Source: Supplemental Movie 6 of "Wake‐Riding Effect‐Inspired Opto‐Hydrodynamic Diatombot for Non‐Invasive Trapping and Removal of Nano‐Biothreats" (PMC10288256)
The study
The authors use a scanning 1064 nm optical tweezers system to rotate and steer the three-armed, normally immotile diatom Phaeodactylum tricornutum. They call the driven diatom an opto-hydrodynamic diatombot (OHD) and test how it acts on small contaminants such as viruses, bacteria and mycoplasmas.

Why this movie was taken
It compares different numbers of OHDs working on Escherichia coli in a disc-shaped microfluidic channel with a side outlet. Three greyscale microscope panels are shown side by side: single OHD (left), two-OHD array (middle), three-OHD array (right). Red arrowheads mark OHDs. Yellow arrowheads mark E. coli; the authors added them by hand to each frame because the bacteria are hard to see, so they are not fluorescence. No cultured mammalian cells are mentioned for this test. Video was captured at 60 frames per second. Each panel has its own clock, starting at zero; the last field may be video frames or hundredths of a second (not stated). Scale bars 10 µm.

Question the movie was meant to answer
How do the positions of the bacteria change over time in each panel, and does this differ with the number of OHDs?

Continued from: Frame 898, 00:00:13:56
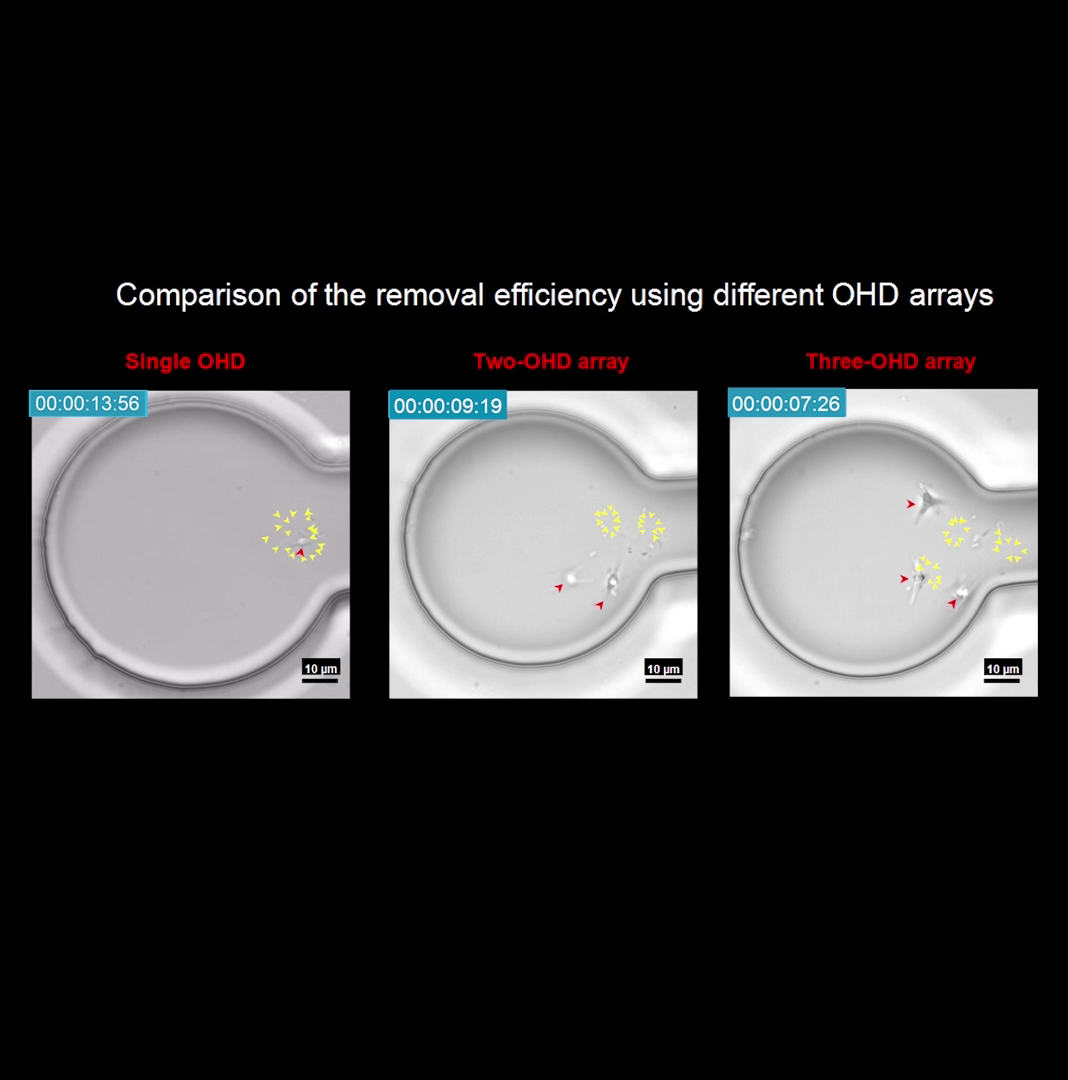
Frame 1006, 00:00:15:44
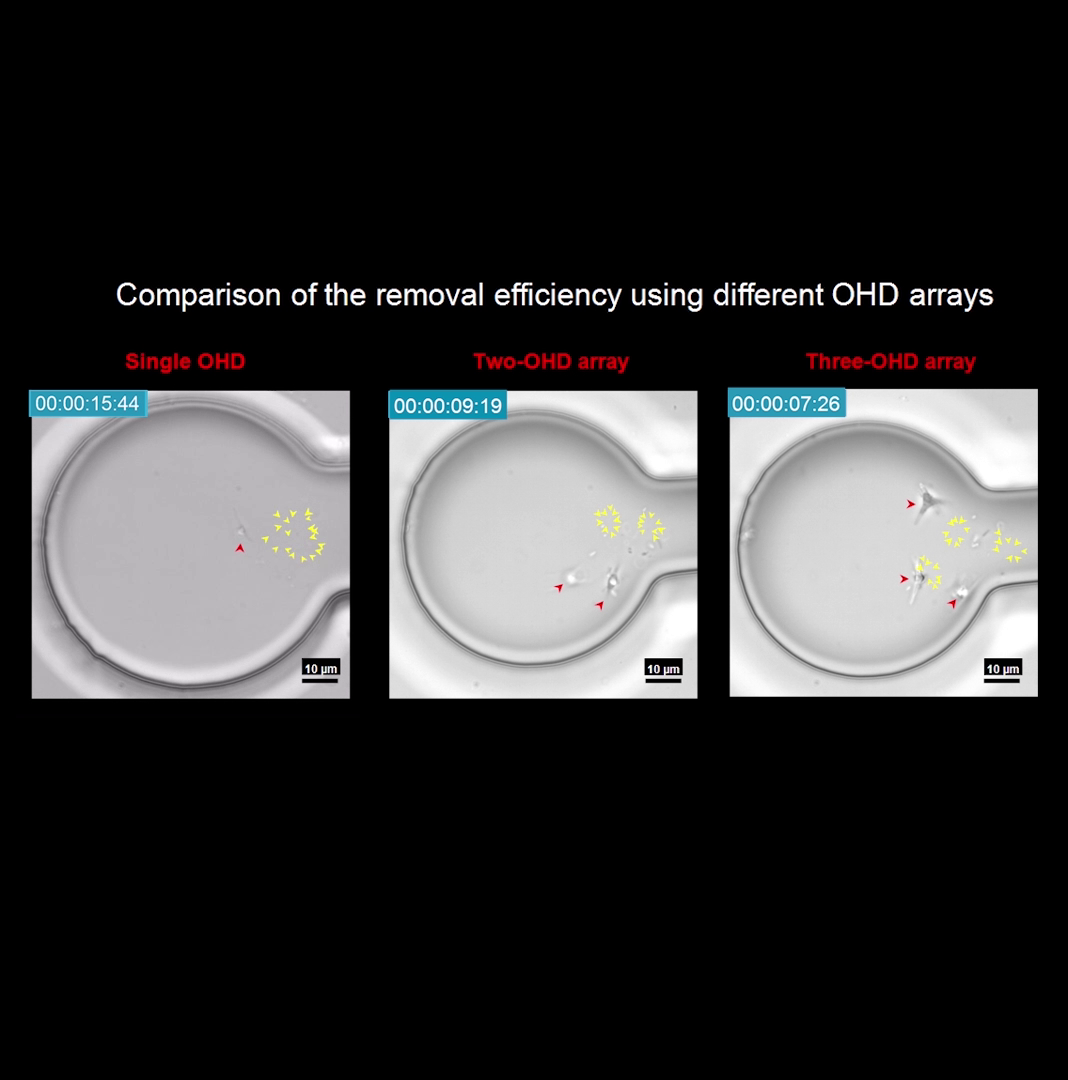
The single diatom now withdraws without its collected *E. coli*, the apparent release step both arrays reached earlier. It stays among the roughly 18 marked bacteria for about 1.8 s of clock time, held in one place and no longer orbiting, while its outline gradually fades as if leaving the focal plane. It then appears about 17 µm back in the chamber, well clear of the group, in a single step that may be a cut. Because viscous flow dies almost at once when the cell stops circling, the bacteria would already have been free of the orbital flow, and once the trap leaves only Brownian motion and any swimming would move them.

The marks do not shift before or during the departure, so they were not tracking individual cells. One small dark body at the edge of the group does drift, by about 2 µm in that time, and is later gone; it is possibly a freed bacterium. Almost nothing else is visible inside the vacated group. The arms lie more steeply at the new site, showing reorientation but not spin.

The group still sits at the outlet mouth, so delivery there is supported, but passage out of the chamber is not shown.

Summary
Each *Phaeodactylum tricornutum* cell acts as an orbiting stirrer and carrier. The laser trap sweeps the flagella-free diatom round a circle about 13 to 16 µm across, roughly 4.5 to 5.6 times per clock second and always anticlockwise as viewed. During collection the arms do not spin in step with the orbit and often hold a steady tilt. At about 150 to 250 µm/s, the moving cell drags nearby *E. coli* with it: bacteria close to a diatom shift far more often than distant ones, and most outer bacteria drift anticlockwise too. At 0 s, 20, 22 and 24 marked bacteria lay scattered around one, two and three diatoms. As the circles were moved through the chambers, free marks fell by 5.6 s to 10, 1 and 2. The missing bacteria had probably been collected: marked groups of similar number reappeared around the diatoms at the outlet, by 6.5 s with three, 7.5 s with two and 13.9 s with one. There the diatoms stopped orbiting, then withdrew by about 7.3, 9.3 and 15.7 s. In both arrays, rod-like bodies were left moving freely nearby, though one trio diatom still touched its group. Capture itself was never directly resolved.

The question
The movie answers this partly. In every chamber, scattered bacteria become grouped at the outlet mouth, and in the trio partly inside the outlet (compare 0 s with 9.20 and 15.44). Arrays gather them faster: the last free mark vanishes at about 6.3 s with three diatoms, 7.1 s with two and 13.9 s with one. Two diatoms halve the time, but three add little, and the pair clears half its bacteria first (2.8 s, against 3.5 s for the trio and 4.9 s for one). The single diatom is slower even though it circles fastest, but its chamber is wider (about 77 against 68 µm). There are no replicates, the steps just before delivery are cut, and hand-placed, rigid rings cannot track individual bacteria. Delivery to the outlet is supported; complete removal is not.

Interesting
1. The bacteria seem to travel with the diatoms and stay behind when they leave. Flow from the orbiting cell, optical trapping or contact with its surface could hold them. In the authors' own simulation, a circling trap without a diatom leaves many particles loose, while the diatom gathers nearly all. I am fairly confident of accumulation, less of its cause. Fluorescent *E. coli* could be imaged with an empty orbiting trap, a stationary trapped diatom and an orbiting one.

2. Diatoms may work additively. Dividing the starting bacteria by the time of the last free mark and the number of rotors gives about 1.4, 1.5 and 1.3 per diatom per second for one, two and three, suggesting shared territory more than cooperative flow. Confidence is low, given unequal chambers and orbit rates. Matched chambers, tracer beads and varied rotor spacing would test it.

3. The orbits seem to drive a slow circulation of the whole chamber. About three quarters or more of the marked shifts away from the chamber's centre are anticlockwise in all three chambers, carrying bacteria toward the outlet along the lower wall and away from it along the upper wall. This could return bacteria from the mouth. Hand-placed marks limit confidence, and a few bacteria move the other way. Reversing the orbit should reverse the drift if flow causes it; swimming bacteria would not reverse.

